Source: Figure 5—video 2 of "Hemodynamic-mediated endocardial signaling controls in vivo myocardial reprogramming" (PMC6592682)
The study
The authors destroy ventricular heart muscle cells in larval zebrafish with a drug-activated toxin system. They study blood flow inside the heart, signalling in its inner lining (endocardium), and the response of the heart muscle cells. One gene they test is trpv4, which encodes a mechanosensitive channel.

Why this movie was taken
It examines blood flow in the mutant fish used in those tests. It shows the heart of a live homozygous trpv4 mutant (trpv4 -/-) at 2 days post-fertilization; no ventricle ablation is mentioned. A companion movie (video 1) shows a wild-type control at the same age. This is a single-panel, greyscale, high-speed bright-field recording with no fluorescent marker, so contrast comes from the tissue and blood cells themselves. The methods give 40 ms per frame (Andor iXon EMCCD camera); some frames in the file are repeats, so playback time may not equal real time. No clock, scale bar or labels are visible in the frames supplied, and the heart chambers are not marked.

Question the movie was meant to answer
How does blood move through the heart of a trpv4 mutant at this stage, and in which direction, for comparison with wild type?

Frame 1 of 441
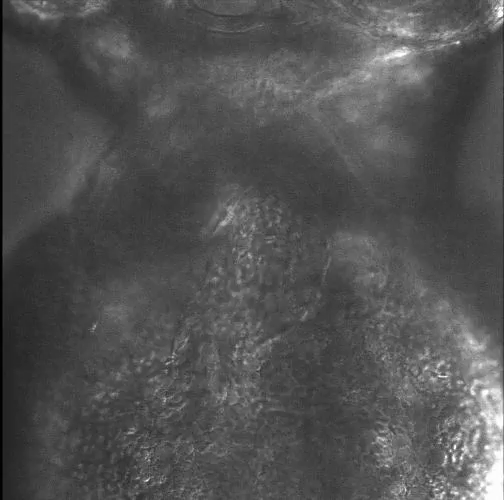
The embryonic heart at 2 days post-fertilization is a looped two-chambered pump. Blood enters the atrium from the sinus venosus on the yolk side, crosses the atrioventricular canal into the ventricle, and leaves headward through the outflow tract. A thin myocardial wall contracts around the endocardium, the lining that senses flow. Mature valve leaflets are normally not yet present at this age. Instead, the timing of contraction and the narrow canal limit backflow, and some reversal at the canal is normal in wild-type embryos.

Trpv4 is a mechanosensitive, calcium-permeable channel, so its loss might impair how endocardial cells read flow. Loss could also alter the flow itself, and this uninjured mutant tests that: does blood still move normally when the proposed sensor is missing?

The mutant has formed a heart region between head and yolk, apparently seen from the ventral side. Granular, cell-sized texture, probably blood cells, fills a tapered zone that narrows toward the head, and fine oblique lines beside it are probably chamber walls. Yolk or overlying skin may add to the texture, so I would not assign atrium, ventricle or canal yet. One still cannot show the phase of the beat or the direction of flow; those need wall movement and cell displacement in later frames.

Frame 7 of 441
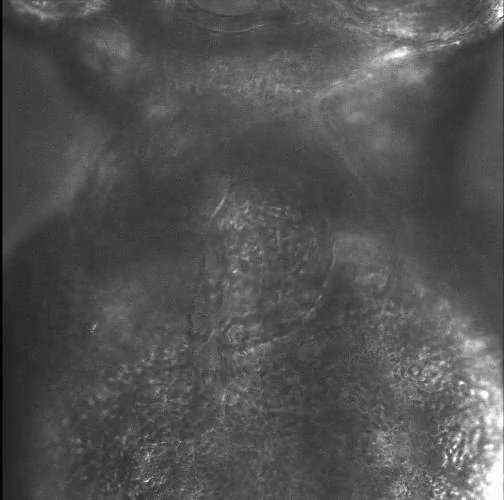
The mutant heart is beating, and its rounded, blood-filled chamber is completing its filling. Its curved outer wall bows outward and rounds up, mostly in the first few frames, while blood cells inside it shift headward and those in the flanking vein drift toward the midline. That direction, with a column of blood entering from the yolk side, makes this chamber probably the atrium, fed by veins through the sinus venosus. An oblique line at its headward tip thins to a single bright stroke; it is probably the lining of the atrioventricular canal, where the atrium would pass blood on.

By the end, a crease crosses the column at the yolkward end of the chamber, beside the inner end of the curved wall. It probably marks the inflow end narrowing as filling ends and contraction is about to begin there.

Filling from the yolk side therefore persists without Trpv4. The ventricle itself is not yet distinct, so forward transfer and backflow at the canal cannot be judged. The interval is only about 200 ms, since one of its frames is a repeat, and covers a fraction of a beat.

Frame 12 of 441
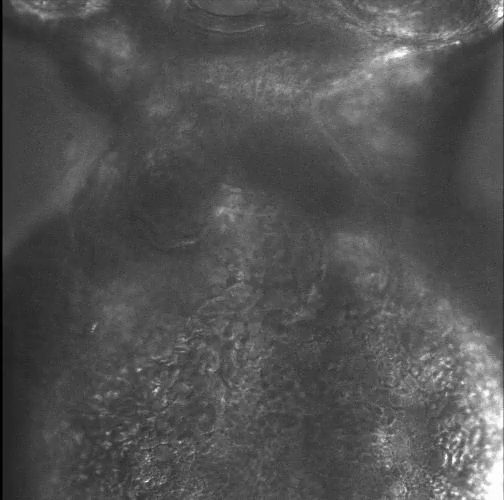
The rounded chamber, probably the atrium, is now contracting: over about 200 ms, its curved wall straightens, then draws inward and headward, and its blood-filled area shrinks. Blood cells at its headward end stretch into streaks mid-contraction, as expected when cells speed through a narrowing outlet. The oblique canal line vanishes at the start, while the chamber is still distended, so the canal probably opens as contraction begins.

The ventricle appears to receive this blood. A new curved border emerges beside the canal on the other flank as the atrium empties, and it probably belongs to a relaxing ventricle that is expanding into focus.

Atrial contraction thus probably pushes blood toward the ventricle without Trpv4. The streaks alone lack direction, but blood cells packed on the yolk side keep creeping toward the heart while the atrium squeezes, more slowly on the flank nearer the atrium's outer wall. Bulk reflux into the veins is therefore unlikely in this stroke, although a small, brief reversal at the inlet could escape detection.

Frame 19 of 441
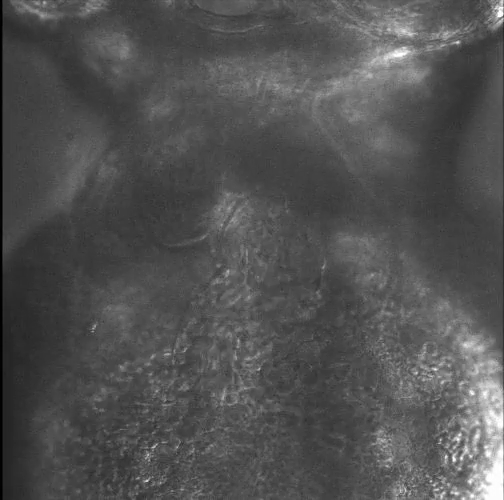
The heart passes from atrial to ventricular contraction, within about 240 ms, one frame being a repeat. The ventricle's curved border first lengthens and moves yolkward, so the chamber is still filling as the atrium finishes squeezing. It reaches its furthest point after three or four frames, then draws back headward, which probably marks the start of ventricular contraction.

The atrium relaxes in step. Its inner wall, sharply notched just after contraction, smooths out as the notch shifts outward, as expected when muscle stops squeezing and blood distends a thin wall. Venous cells run faster toward the midline as the ventricle turns, and blood cells then reappear in the emptied chamber late in the interval, elongated along the head-yolk axis. Venous refilling is the best reading.

The oblique lines that return at the headward tip lie where the canal line stood before, so they are probably canal lining rather than moving blood. Alternating contraction and re-expansion show that the mutant's two chambers still take turns without Trpv4. Brief reflux at the canal cannot be excluded here, because no cells can be resolved in it.

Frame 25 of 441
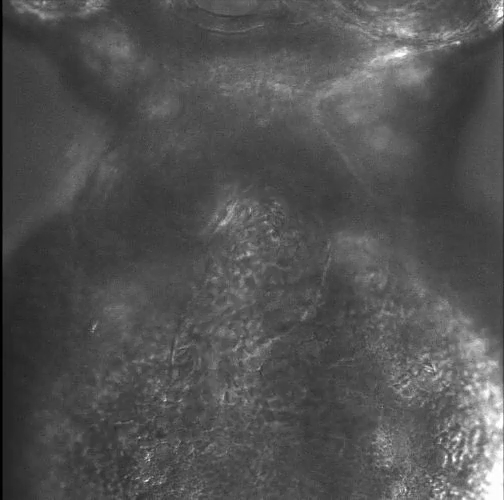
The atrium is refilling while the ventricle contracts. The ventricle's curved border keeps drawing headward, shortens toward the midline and is lost by about the middle of the interval, through contraction and leaving focus. On the opposite flank, the atrium's outer wall lengthens into a continuous curve reaching back toward the yolk.

Blood cells fill the dome at the headward end of the atrium and move headward, away from the inlet, so venous inflow rather than reflux from the ventricle is filling it. Flow runs toward the midline in the veins and slows in the dome. Cells in the column change from axial streaks to more compact shapes, as expected when inflow slows in a filling chamber. The oblique lines beside the dome sharpen at the base of the vanished ventricular border; they are probably the canal lining narrowing while the ventricle ejects.

The atrium ends nearly as it began the recording, so one beat has almost passed, lasting roughly 24 frames. Without Trpv4, ventricular contraction and atrial filling overlap in the usual alternating way. Where the ventricle sends its blood is not visible, and a small leak back through the canal remains possible.

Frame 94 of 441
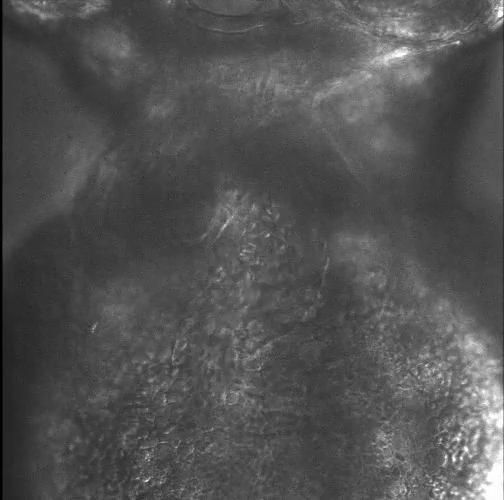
The mutant heart is still cycling regularly, and the order of its movements now supports yolk-to-head flow. The blood-filled chamber distends toward its curved outer wall, then contracts abruptly, nearly emptying its headward end. As it empties, the dark chamber on the opposite flank gains a rounded border, which then draws back headward and fades as blood cells refill the first chamber from its yolkward side. This fits an atrium loading a ventricle, which then ejects while the atrium refills from the sinus venosus.

Similar states recur about 24 frames apart. Once the repeated frames are left out this is about 21 distinct frames, or roughly 0.84 s per beat at 40 ms each.

The junction between chambers is probably the atrioventricular canal. Its oblique lines return in the same place, so they are more likely canal lining than fast-moving cells. Coordinated pumping evidently does not require Trpv4 at this stage, but brief backflow remains possible, and normality needs the wild-type comparison.

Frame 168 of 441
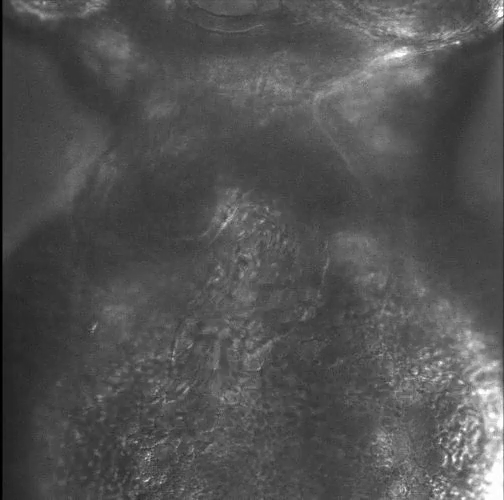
The mutant heart holds a steady rhythm: three beats or so later, both chambers return to nearly the same shape at the same phase, with a similar amount of blood in the column. No progressive dilation, stalled blood or dropped beat is apparent, so contraction remains stable without Trpv4.

The beat is asymmetric. The probable atrium fills gradually over more than half the cycle, then empties within about six frames as its cells blur into streaks converging on the junction. The ventricle's rounded border then appears, and shrinks as the atrium refills.

The oblique lines at the junction now look more like canal lining than moving cells: they narrow to a thin line late in atrial filling, then vanish as the atrium begins to discharge. Opposed endocardial walls probably close the canal, then part. This would limit reflux, but blood re-entering the atrium early in refilling could still include some from the ventricle.

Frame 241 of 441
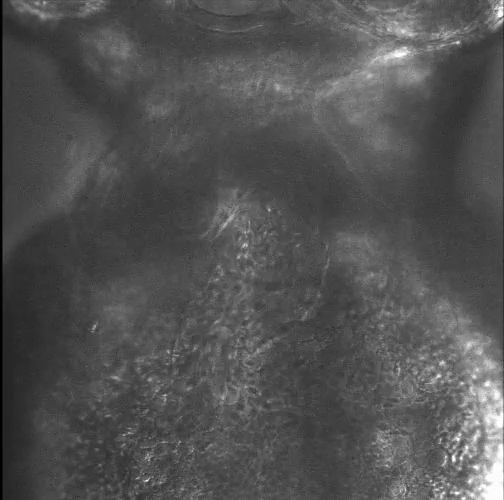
The mutant heart keeps the same stable cycle. About three beats on, at roughly 24 frames per beat, it returns to nearly the same shape at the same phase, with similar blood filling and no sign of dilation or lost rhythm.

The order of refilling strengthens the yolk-to-head reading. As the probable atrium contracts, its headward end clears of distinct cells while cells stay packed on the yolk side, and its inner edge pulls in as a crease. Cells then reappear progressively from the yolk side toward the headward dome, many stretched along that axis. This is what venous inflow into a relaxing atrium should produce; large reflux from the ventricle should instead bring cells back first at the junction.

That narrows my earlier concern that ventricular blood contributes to refilling, but does not remove it: a hazy patch persists at the probable canal early in refilling, and could be cushion tissue or briefly reversing cells. Trpv4 therefore seems dispensable for bulk forward transport here, though this says nothing about whether the endocardium senses that flow.

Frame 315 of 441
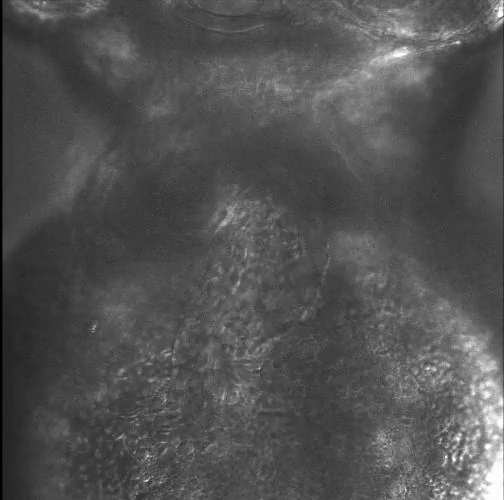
The mutant heart keeps the same rhythm of roughly 24 frames per beat. About three beats on, the probable atrium is again refilling, slightly later in the phase than before and so a little fuller, with no sign of dilation or weakening.

This beat refines when backflow could occur. As the atrium discharges, blood cells in its headward dome stretch into streaks fanning toward the junction, and its inner wall folds toward the midline. The ventricle's border then appears, and only a hazy patch marks the canal. The canal's oblique lines return while that border is still visible, and they sharpen as it fades. Canal closure therefore probably begins around ventricular contraction, earlier than late atrial filling, where I placed it before.

Meanwhile the atrial wall moves back outward and cells repopulate the chamber, again fitting venous inflow. Any reflux would probably be confined to the short hazy phase, when cells at the canal cannot be resolved. Forward pumping thus persists without Trpv4, but the absence of backflow is not shown.

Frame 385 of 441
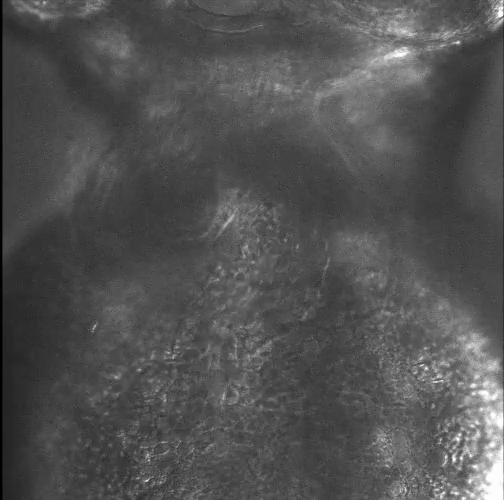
The mutant heart is still pumping in the same stable cycle of roughly 24 frames. About three beats on, the probable atrium is again in early refilling, slightly earlier in phase than before, since a trace of the ventricle's border remains beside the sharpened canal line. Wall excursion and blood filling show no sustained change.

This beat refines the order of events. As the atrium discharges, its inner wall folds toward the midline, and the ventricle's border appears, lengthens and moves yolkward as that chamber fills. The border then turns back headward, so the ventricle has probably begun to contract, and only after that do streaked cells reappear in the atrium's headward dome. The border still looks long at that moment but has already retreated most of the way it will while in focus. Atrial refilling and ventricular contraction therefore start almost together, and timing alone cannot say whether the first blood back is venous.

Venous cells heading toward the midline and the column's headward movement favour inflow from the veins into a relaxing atrium. The canal stays unresolved in these few frames, so small reflux remains possible, and outflow is inferred from the wall. Bulk forward pumping evidently persists without Trpv4.

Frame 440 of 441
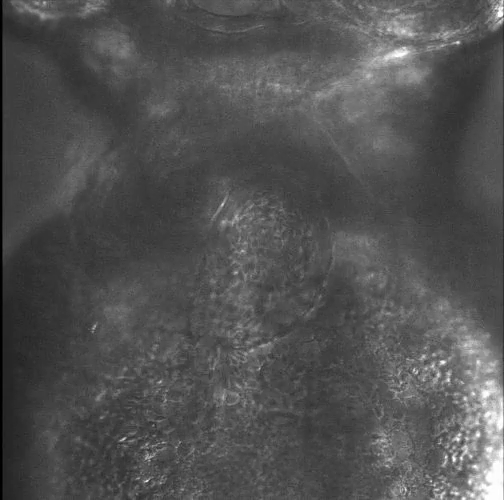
The mutant atrium ends the recording nearly full and about to contract again, a little over two beats on and about 7 frames later in the cycle than before. Its outer wall bows into a smooth arc that curves back toward the midline at the yolk end, where blood cells converge on what is probably the narrow inlet from the sinus venosus. The canal's lining is now a single thin line, as expected if its walls are pressed together.

In this beat that line disappeared while the atrium was still distended, just before its cells streaked and its inner wall folded. The canal therefore probably opens at the onset of atrial contraction. The ventricle's border then appeared, and faded as the atrium refilled from the yolk side.

Without Trpv4, the heart thus keeps coordinated, probably yolk-to-head pumping throughout. Brief reflux through the hazy canal is not excluded, and equivalence to wild type needs the companion movie.

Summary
The two-chambered heart of the trpv4 mutant works as a serial pump. Veins on both flanks of the yolk send blood to the midline and headward into the atrium; the atrium then contracts through the atrioventricular canal into a relaxing ventricle, which contracts while the atrium refills. Chamber names rest on this order and on the wild-type companion, whose chambers lie the same way.

About 18 near-identical beats follow one another, each roughly 24 frames of the file. Without the 59 repeated frames a beat is about 21 distinct frames, or 0.84 s at 40 ms each, near 72 per minute over some 15 s. The atrium fills over more than half the cycle and empties in about six frames. The canal's lining thins to a single line late in filling (frame 440), then disappears as the atrium discharges.

No dropped beat, dilation or stalled blood appeared, so rhythmic coordinated pumping does not require Trpv4 at this stage. A later study likewise found normal heart rate and morphology in trpv4 mutant larvae (PMC10817848).

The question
Blood moves from the yolk-side veins through the atrium toward the ventricle, in pulses. Pooled over all beats, cell displacements point toward the midline in the veins, headward through the inlet and atrial dome, and toward the canal as atrial contraction begins. Venous inflow slows during atrial contraction without sustained reversal. The ventricle's border moves yolkward as the atrium empties, then headward as it contracts (frames 12–25).

The wild-type movie shows the same direction and order, with a beat of about 0.82 s by the same conversion. No gross difference appears between these two fish, though focal planes differ. Ejection into the outflow tract was not seen directly. Cells cannot be followed through the canal during and just after atrial contraction, so brief reflux there is not excluded; some reversal is normal in wild type at this age (PMC2773122).

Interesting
1. The canal line shifts headward during each atrial filling, then vanishes as the atrium discharges. Opposed endocardial walls may seal the canal and be carried by the distending atrium. The repetition is certain; closure is moderately likely, since an oblique line moving sideways through focus would look similar. Fast light-sheet imaging of labelled endocardium and red cells would test it.

2. Venous inflow speeds up, about threefold in one vein, just as the ventricle's border turns from filling to contraction; the wild type shows the same coupling. Ventricular contraction might pull on the junction and help draw in venous blood, or the atrium may simply relax at that moment. The timing is well supported, the mechanism speculative. Particle tracking before and after atrioventricular conduction block would separate these.

3. Beat spacing varies by less than 1%, although Trpv4 is calcium-permeable. Pacemaking and conduction may not need it, or other channels may compensate. Regularity over this short recording is well supported; the absolute rate depends on the stated frame time. Timestamped recordings of several mutant and wild-type siblings, with calcium imaging, would test for subtler differences.

